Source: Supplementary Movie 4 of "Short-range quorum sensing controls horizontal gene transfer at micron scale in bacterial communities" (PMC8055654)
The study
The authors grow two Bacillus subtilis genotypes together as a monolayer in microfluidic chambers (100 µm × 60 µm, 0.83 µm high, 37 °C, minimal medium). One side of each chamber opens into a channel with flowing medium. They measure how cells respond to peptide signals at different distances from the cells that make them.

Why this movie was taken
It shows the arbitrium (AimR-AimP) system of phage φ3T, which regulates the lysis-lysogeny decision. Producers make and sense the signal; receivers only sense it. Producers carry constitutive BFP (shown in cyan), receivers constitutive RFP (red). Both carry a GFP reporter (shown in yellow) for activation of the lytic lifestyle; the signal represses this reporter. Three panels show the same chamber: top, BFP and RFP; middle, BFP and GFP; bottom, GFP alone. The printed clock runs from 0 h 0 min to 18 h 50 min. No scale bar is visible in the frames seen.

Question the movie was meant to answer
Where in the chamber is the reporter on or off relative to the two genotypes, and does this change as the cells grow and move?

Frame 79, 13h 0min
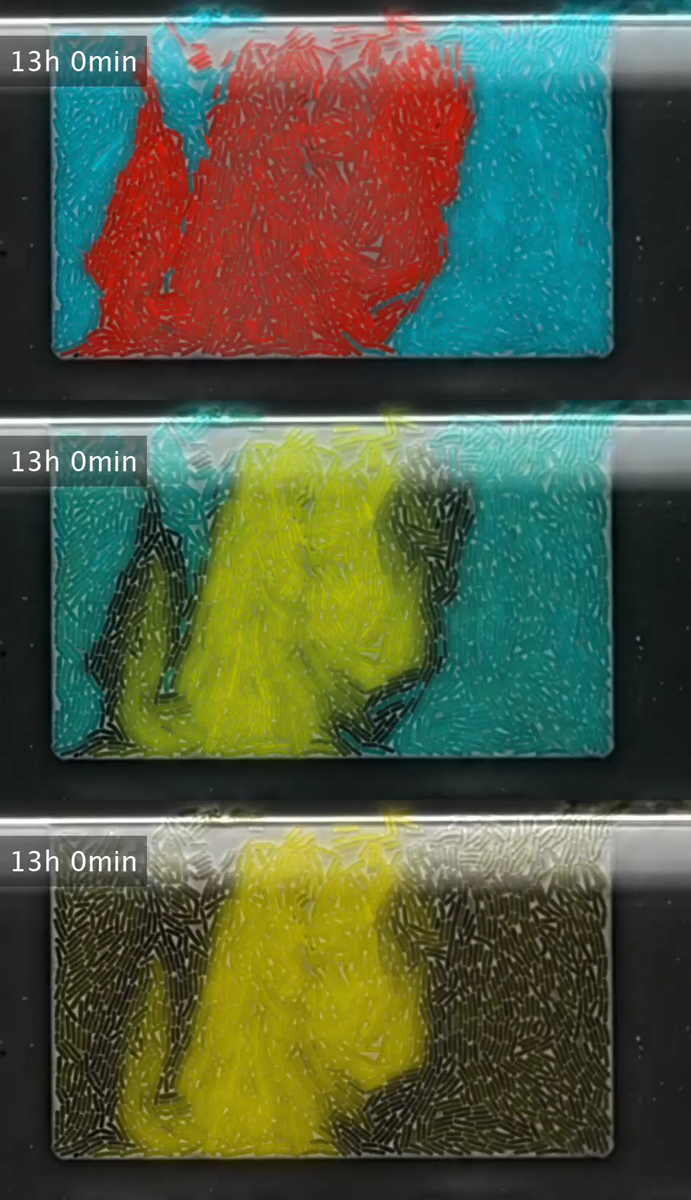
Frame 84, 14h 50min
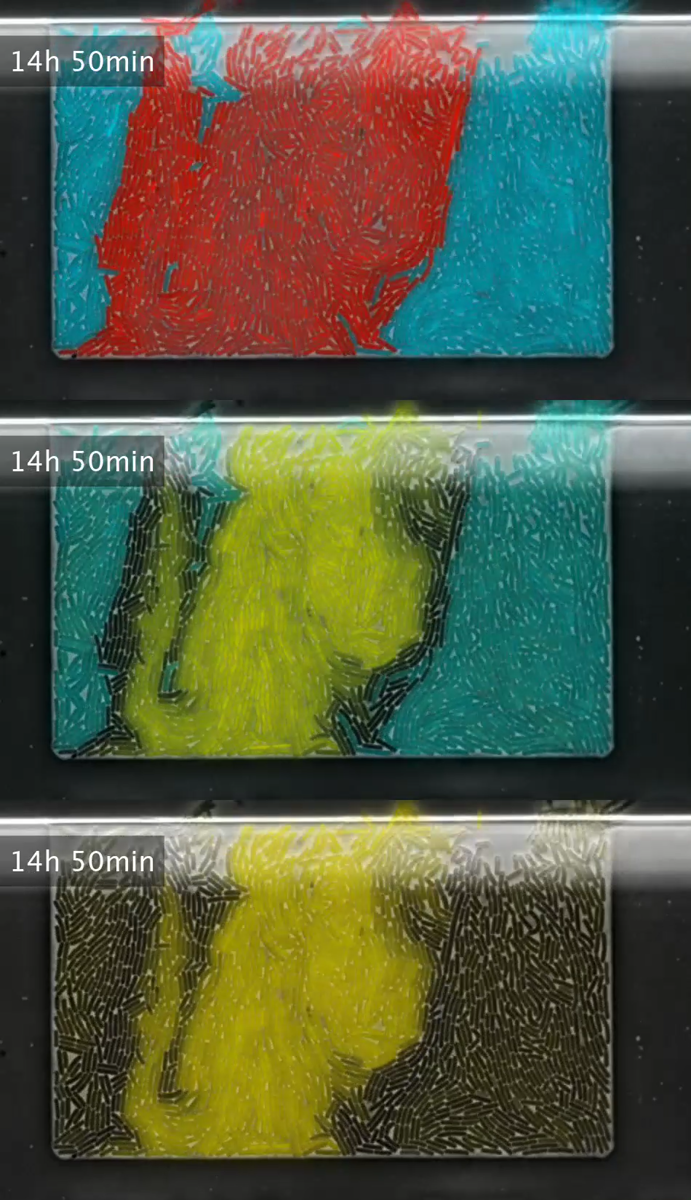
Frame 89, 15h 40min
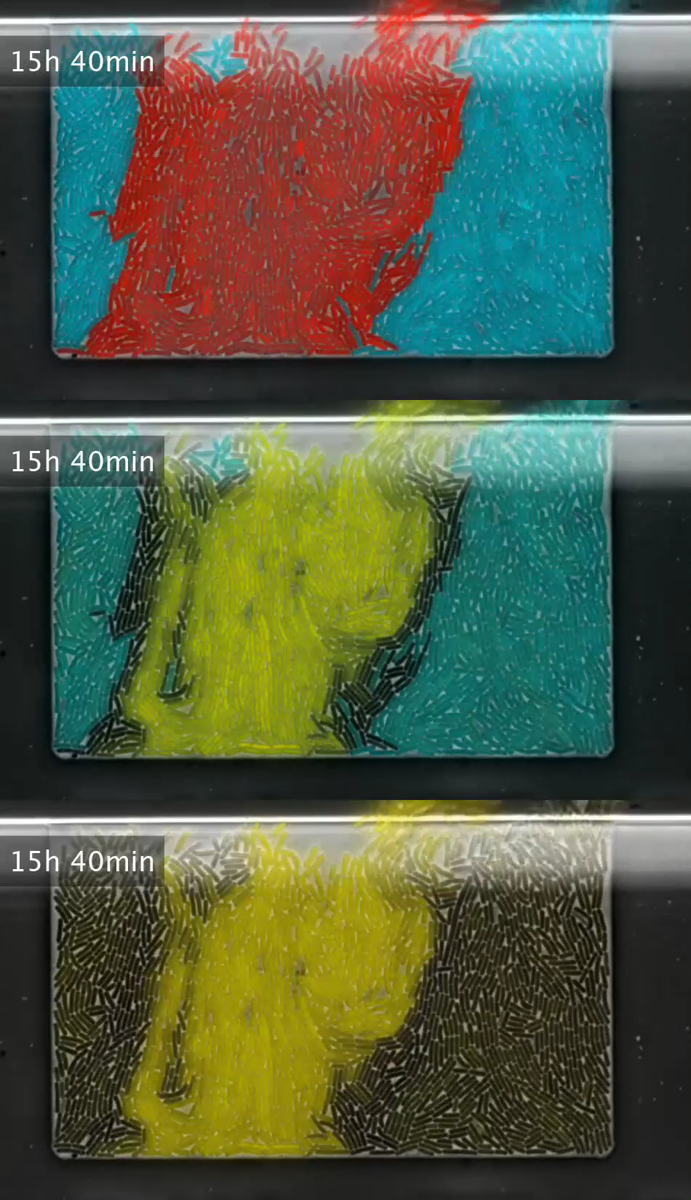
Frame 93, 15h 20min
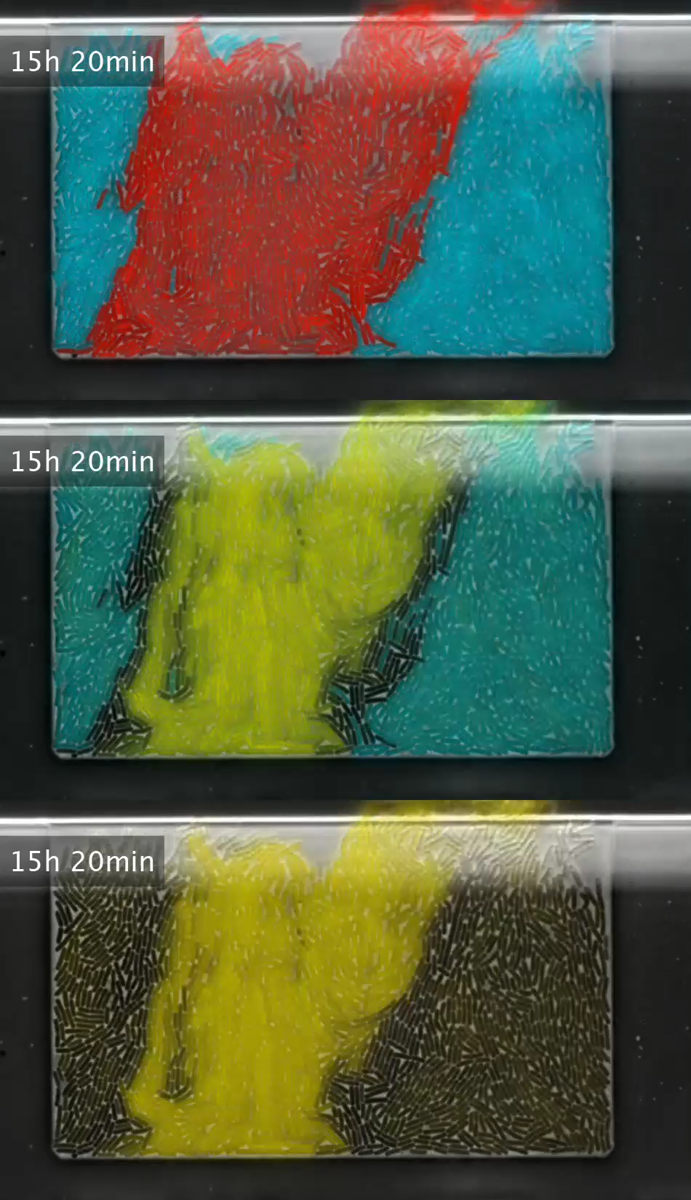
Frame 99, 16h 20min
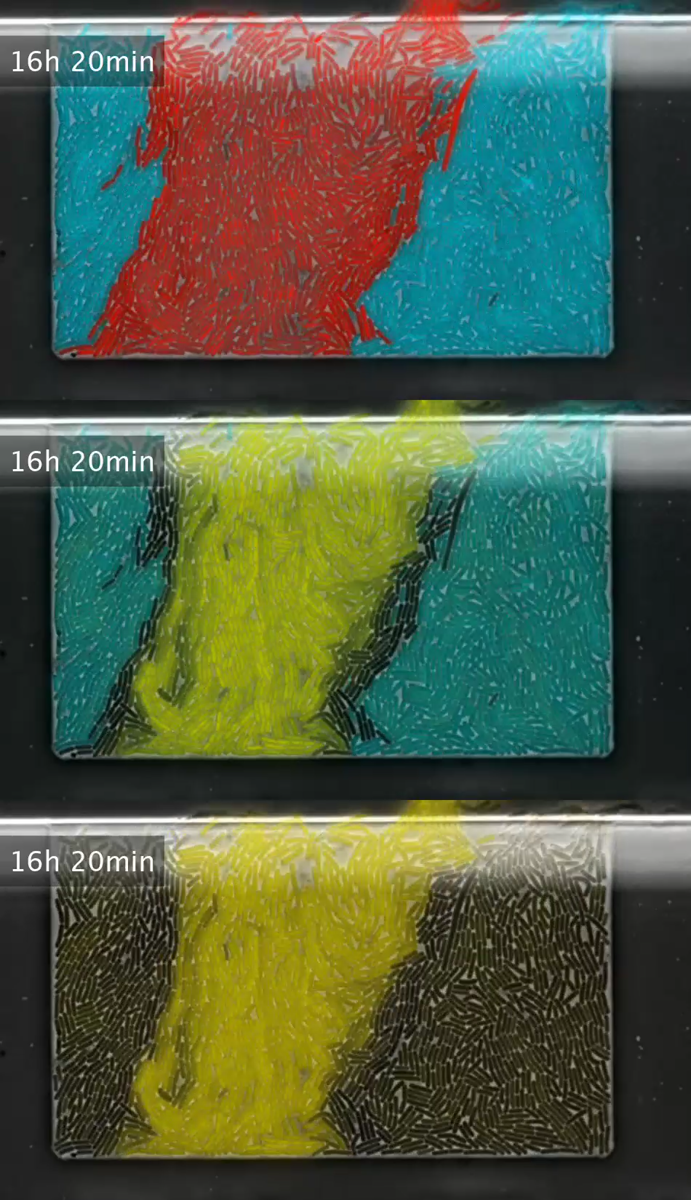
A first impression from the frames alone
One to three trapped producers stay GFP-off and keep only a one- to two-cell dark halo. Seen: as the producer file in the left cleft breaks up, one to three producers remain trapped near the back of the seam for hours. They still look BFP-positive and GFP-dark, with only one or two dark receivers around them and GFP-bright receivers just beyond. Inference: this is close to a point-source experiment. A nearly isolated producer surrounded by cells that take up peptide still appears repressed, so its own AimP may be enough (self-signalling), while its reach is shorter than that of a continuous producer front. If so, range depends on source number and geometry, and arbitrium could act partly as a self-sensor. Alternatives: the producers and halo are slow-growing cells that keep an older dark state.

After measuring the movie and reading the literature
Lone signal-producing bacteria stay off amid switched-on neighbours
In one spot of one movie, one or two signal-making bacteria trapped among signal-receiving cells kept a viral lysis reporter low in themselves and a thin ring of neighbours for about three hours, which the source paper already reports for other isolated cells.

The key controls are absent. There is no producer lacking the signal gene, and the test I could run in the movie did not rule out a leftover dark state. What follows rests on one trapped group in one movie.

The observation itself holds. As a wedge of producers is squeezed out, one or two stay at the tip of the closing seam from frame 76 to 96, about 200 minutes by frame number, because the printed hours are misrounded. Their GFP is 38-46 in frames 79-92, against about 16 in bulk producers and 130 in bulk receivers. They are strongly but not fully dark. Random patches in the receiver block never fell below 51. A search of the whole movie found six lasting isolated-producer tracks, all dark, but five lie within the normal reach of a larger cluster and are uninformative.

The ring is narrow. The reporter reaches half its range at 1.7-2.6 um from the trapped cell, against 3.1-3.4 um at the broad fronts in frames 87-89. A weak source in a community that absorbs the signal would look like this, although glow from bright neighbours would also narrow it.

Is the darkness maintained? For: the level was flat from frame 79 to 92 and rose from about 40 to 76-90 after the last producer dwindled. Against: one step coincides with a focus change; producers had risen from 24 to about 40-46 as their neighbours were lost; and upper-seam receivers without visible producers also stayed flat at 55-70 through frame 92. That orphan seam is brighter than the trap, so local signal remains the better account, at about 65%, with a leftover state at about 28%. Cell-autonomous self-sensing is not shown, because touching receivers are nearly as dark as the producers.

In Movie 5, a related ICEBs1 system, five of five isolated-producer tracks are bright (98-139) by the same search. The measurement can therefore detect failed repression, though a different system is a contrast and not a control.

The source paper already makes the main point. It says phi3T stayed shut down even when producers were surrounded only by receivers, and Supplementary Fig. 20 shows such a file with its dark halo. Supplementary Fig. 19 gives ranges at broad fronts. Size dependence is modelled and measured for PlcR-PapR, and lag is discussed. What remains is a halo width and a recovery course for one group: a small addition.

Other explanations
1) Leftover dark state in slow-growing cells, about 28% as main cause. For: the trap is nearly stagnant (0-1 px/frame lateral against up to 3-6 px in the receiver block). The upper seam, with no producer seen after frame 85, rose to 66-70 by frames 86-88 but then stayed at 55-70 until 92, slope -0.01 per frame, so producer-free receivers can also stay partly dark for over an hour. After loss, the trap had not reached bulk level by frame 108. The paper names this lag for small clusters. Against: the orphan seam is brighter than the trap (55-70 against 39-46) and the trap brightened after losing its producer. 
2) Signal from the broad left front, about 4%: bright receivers lie between it and the dark island. 
3) Noise, masking or display artefact, below 3%: sham patches. 
4) Neighbour glow may explain the incomplete darkness and may narrow the apparent halo; not separable here. 
5) Dying producer lacking GFP synthesis: possible in frames 93-96.

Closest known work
PMC8055654 (source, opened) is the nearest: same system, reporter and claim for isolated phi3T producers. Left as new: a halo width and a recovery course for one trapped group. PMC8612738 (opened at keyword passages): arbitrium in SPbeta prophage induction; no spatial or single-cell test in those passages. PMC8464984, PMC6458997, PMC9232636, PMC10769878, PMC9126285: openings seen in search only, not opened; mechanism, host factors or theory. Bareia et al. 2018 on self-sensing in B. subtilis is cited by the source supplement; not found in search, not read.

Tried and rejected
My earlier argument that darkness outlasted the lag: withdrawn, since producer-free seam receivers were also flat. Counting the other 5 isolated tracks as support: rejected, too near producers. Cell-autonomous self-sensing: no clear gap from touching receivers. Clock labels: misrounded. Frame 93 step as biology: focus changes there. Right-front half-rise after frame 89: seam ragged. Growth of trapped producers: mask area 49-94 px fluctuates too much.

